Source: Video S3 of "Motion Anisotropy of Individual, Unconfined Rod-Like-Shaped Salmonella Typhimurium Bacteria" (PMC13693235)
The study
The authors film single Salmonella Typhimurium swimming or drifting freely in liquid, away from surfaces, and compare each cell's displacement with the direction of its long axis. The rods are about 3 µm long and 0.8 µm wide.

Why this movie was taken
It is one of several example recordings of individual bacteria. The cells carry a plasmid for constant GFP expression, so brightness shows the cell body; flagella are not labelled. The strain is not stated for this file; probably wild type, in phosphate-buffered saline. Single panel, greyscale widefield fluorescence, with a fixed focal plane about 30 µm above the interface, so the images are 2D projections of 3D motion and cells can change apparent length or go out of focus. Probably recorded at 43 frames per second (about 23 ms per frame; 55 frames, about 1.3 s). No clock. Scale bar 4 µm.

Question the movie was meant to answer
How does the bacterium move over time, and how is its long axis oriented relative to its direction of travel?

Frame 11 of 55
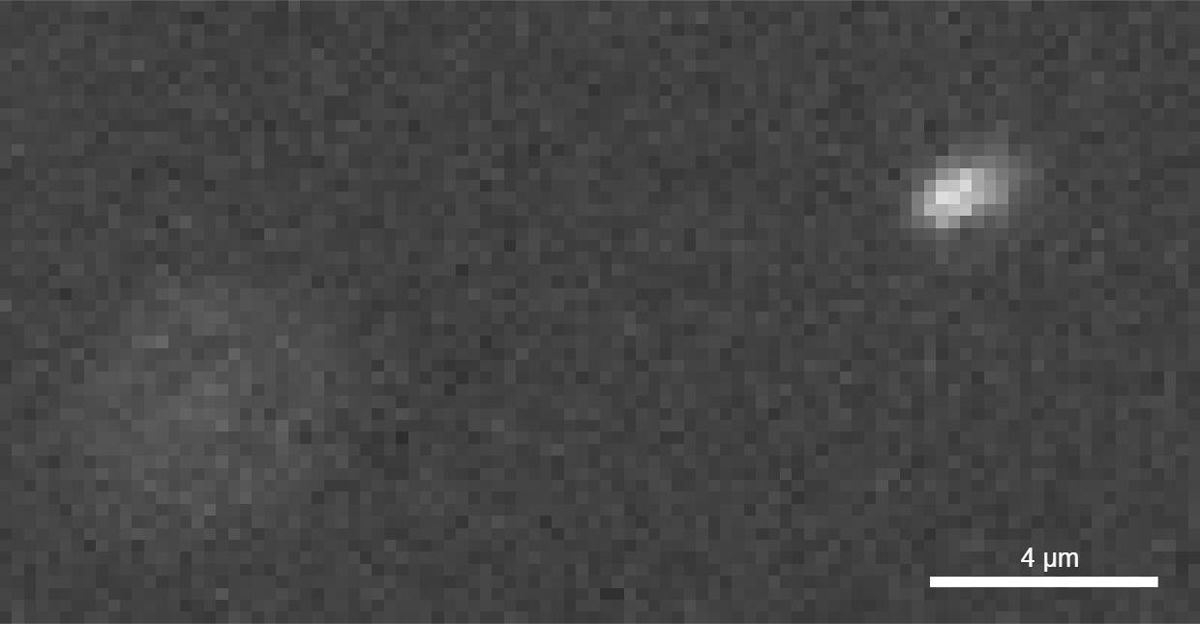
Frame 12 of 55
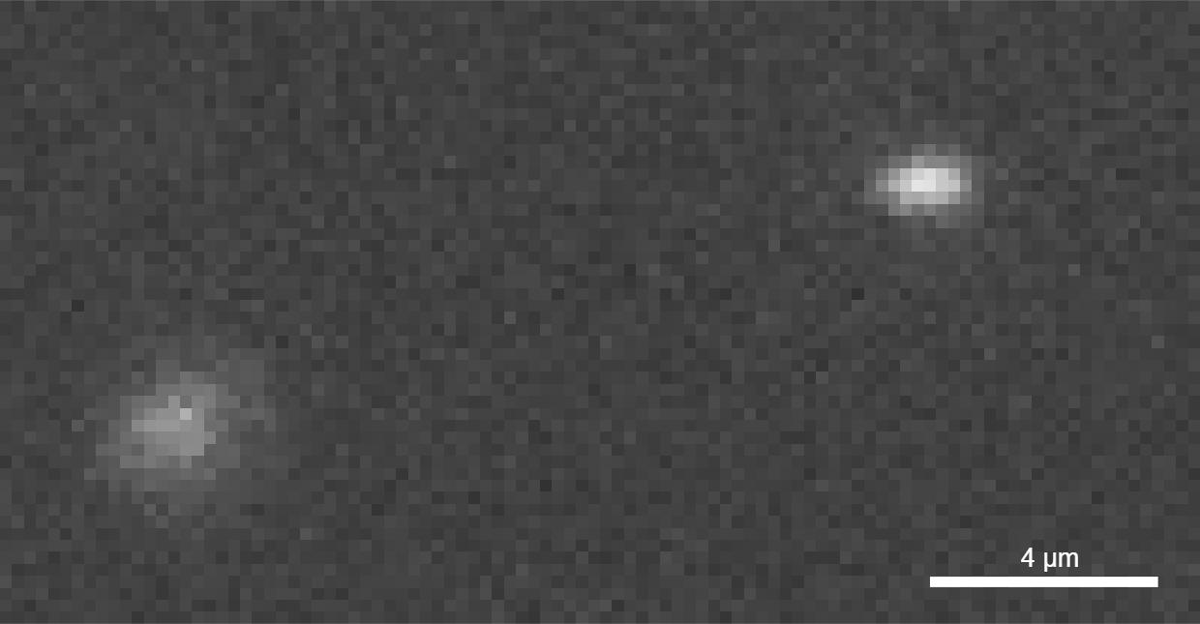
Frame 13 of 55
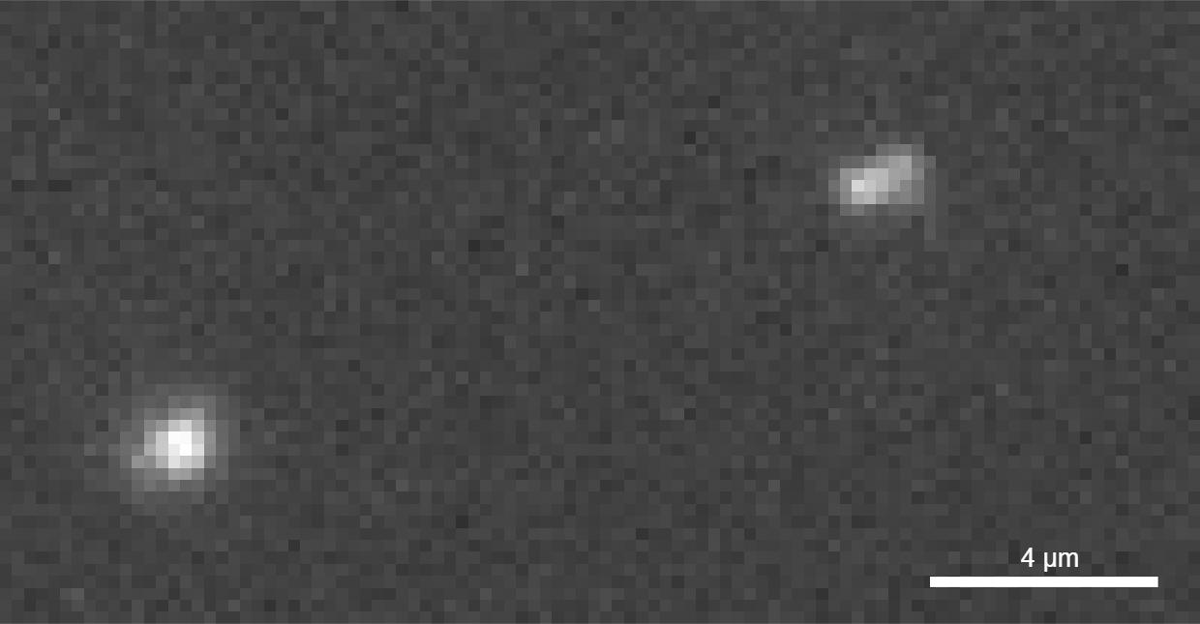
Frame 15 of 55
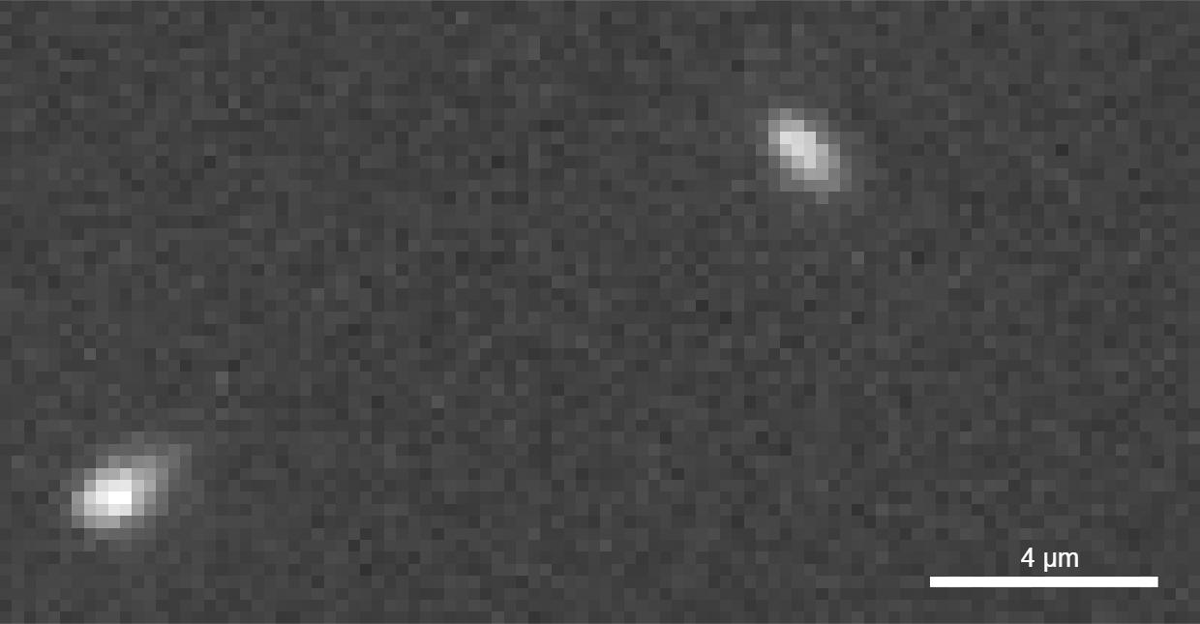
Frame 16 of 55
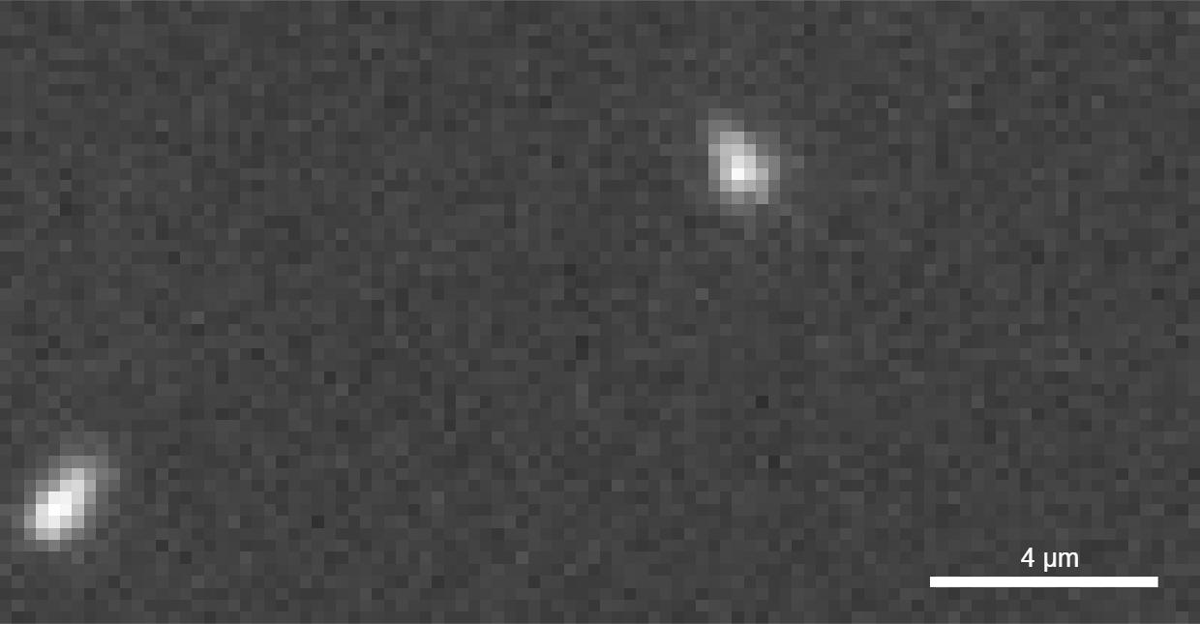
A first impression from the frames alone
The cell stays near the focal plane while its rod takes almost every pose, including near end-on. Seen: for about 0.9 s the cell travels well over 10 µm sideways and never becomes more than moderately blurred. In the same period its image is compact or round in frames 28, 30, 36, 45 and 48, broadside to travel in 14 and 34, and roughly along travel in 42. Inference: the mean course must lie mostly in the plane, so a rod that points steeply in depth is strongly misaligned with its own net path. This looks more like very wide precession, or near end-over-end turning under propulsion, than a modest wobble about thrust. The notes treat tilt and depth travel as linked; sustained focus limits how much travel can be hidden in depth. A bundle attached on the side of the cell, or several competing bundles, could do this. A truly short cell would weaken the argument because a round image would then need less tilt.

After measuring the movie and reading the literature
Swimming Salmonella points far off its course
One short Salmonella cell that travels about 16 µm sideways near the focal plane keeps swinging its body to large angles from its path, in a few frames almost straight along the line of sight, a wide swing that the authors already describe for this species, though only within the image plane.

What cannot be tested comes first: this is one cell, at 43 fps, without labelled flagella, a measured point spread function or direct depth. No control movie of an aligned or non-flagellated cell is in the files.

The cell enters from out of focus, swims left, almost stalls, drifts down the image, swims left again and leaves focus. Over frames 10-48 it moves 16.2 µm net along 25.9 µm of track. Its narrow image width stays at 0.28-0.50 µm except in frame 37 (0.60), while entry and exit broaden it beyond 1 µm. The focus argument is therefore sound for most of the movie, but weak in the stall and slow stretch (17-31) and at frame 48.

Five frames are compact and sharp. Over 27 combinations of length and optics, frames 28, 30 and 40 stay above 60° of tilt, frame 45 at 58-76°, and frames 36 and 48 fall to about 50°. Planted tilts were recovered, with no false high tilts. Only 40 and 45 lie in the fast, apparently shallow leg, so the firm case for a steep rod on a flat course is two frames. The cell is short, about 2.2-2.4 µm, which weakens but does not remove the argument. The reader's 'broadside' holds for frame 14 but not securely for 34.

In fast focused frames, 20 of 20 angles to the smoothed course exceed 25° and 6 of 20 reach 60°; the median is 48°, stable for the smoothing window (45-51°) but 40-58° across lengths. With the shortest length, 6 of 20 fall below 30°. This favours wide irregular precession over a small wobble, but a constant cone does not fit the steepest frames, no wobble period is significant, and near-random propelled turning remains a serious rival. The evidence against it, few broadside views, weakens from 1/17 to 4/20 with shorter windows.

Repeats are limited. S2 has six sharp round frames among elongated ones, while circling. S1 is ambiguous because it never looks long. The 250-fps files could not be tested for end-on poses.

The paper already owns the main point: active, non-aligned cells in S1-S3 and precession-type motion with 110-161° corridors. It does not measure inclination and excludes compact images. What remains is a small depth refinement for one cell. The bundle pushing the body off axis is a known cause of wobble in Salmonella; whether it acts here is untested.

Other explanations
(1) End-over-end or near-random turning under propulsion (about 30%). For: a random axis gives median 61° and fraction >=60° tilt 0.14, near the data (53° and 0.11 over 38 frames, L=1.6; L=2.0 gives exactly 61°); stall and sharp turns; no periodicity. Against: broadside views in fast frames with tilt <=50° are few, 1/17 with 7- or 9-frame windows, but this weakens to 3/20 and 4/20 with shorter windows (random predicts 0.33). Not separable at 43 fps.
(2) The path itself rises and falls steeply with each compact image (about 10% as the whole account). For: possible at 48 and in 17-31, which includes compact frames 28 and 30; near frame 45 the fitted depth changes by about 0.5 µm while the cell moves 0.4 µm sideways (44 to 45). Against: focus control; the net course over 43-47 covers 3.2 µm sideways with every image sharp.
(3) Short cell with ordinary wobble below 25° (about 4%). For: the cell is short; L=1.3 lowers many angles. Against: frames 40 and 45 still need at least 58° in all 27 models; aspect ratio reaches 2.08.
(4) Blur, smear or noise making round images (about 1%): round frames are narrow both ways; 0/45 false high tilts at true tilts 0-45°.
(5) Passive drift or convection: rejected for the fast legs (27-40 µm/s smoothed). The authors drift-correct tracks; these videos may be uncorrected (inference).

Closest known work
Nearest: PMC13693235 (source, opened): same movies; wide precession and loss of alignment already reported in projection. What is left: tilt estimates for the compact frames of one cell and the use of focus to limit depth travel. PMC6126814 (opened, passages): Salmonella hook-length variants in bulk; body wobbling caused by the bundle pushing the body off axis; population averages, no single-cell tilt in the passages read. PMC12173490 (opened, passages): E. coli simulation; wobble angle between body and bundle grows with torque and varies regularly; quotes body rotation 23±8 Hz, close to the 21.5 Hz Nyquist limit here. PMC8291660 and PMC7940165: search openings only. The E. coli <25° paper was not opened, only cited through the source.

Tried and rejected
No significant period in axis, tilt or position at 43 fps. 250-fps moment analysis: position peaks near 8 Hz in all three files, but saturation, overlapping cells and the 31-frame background subtraction make it unreliable; axis peaks differ between files and do not match it consistently. First S2 track locked onto the scale-bar label; redone. First noise estimate included the scale bar; redone. S1 count cleaned of a bad edge fit, 21 of 41; its short maximum width made me withdraw S1 as a clear repeat. Rod fits to the data have reduced chi-squared 1.2-2.4, so their formal errors are too small; the model-grid range is used instead. The cone simulation is geometric with assumed errors and a 25° tilt floor.

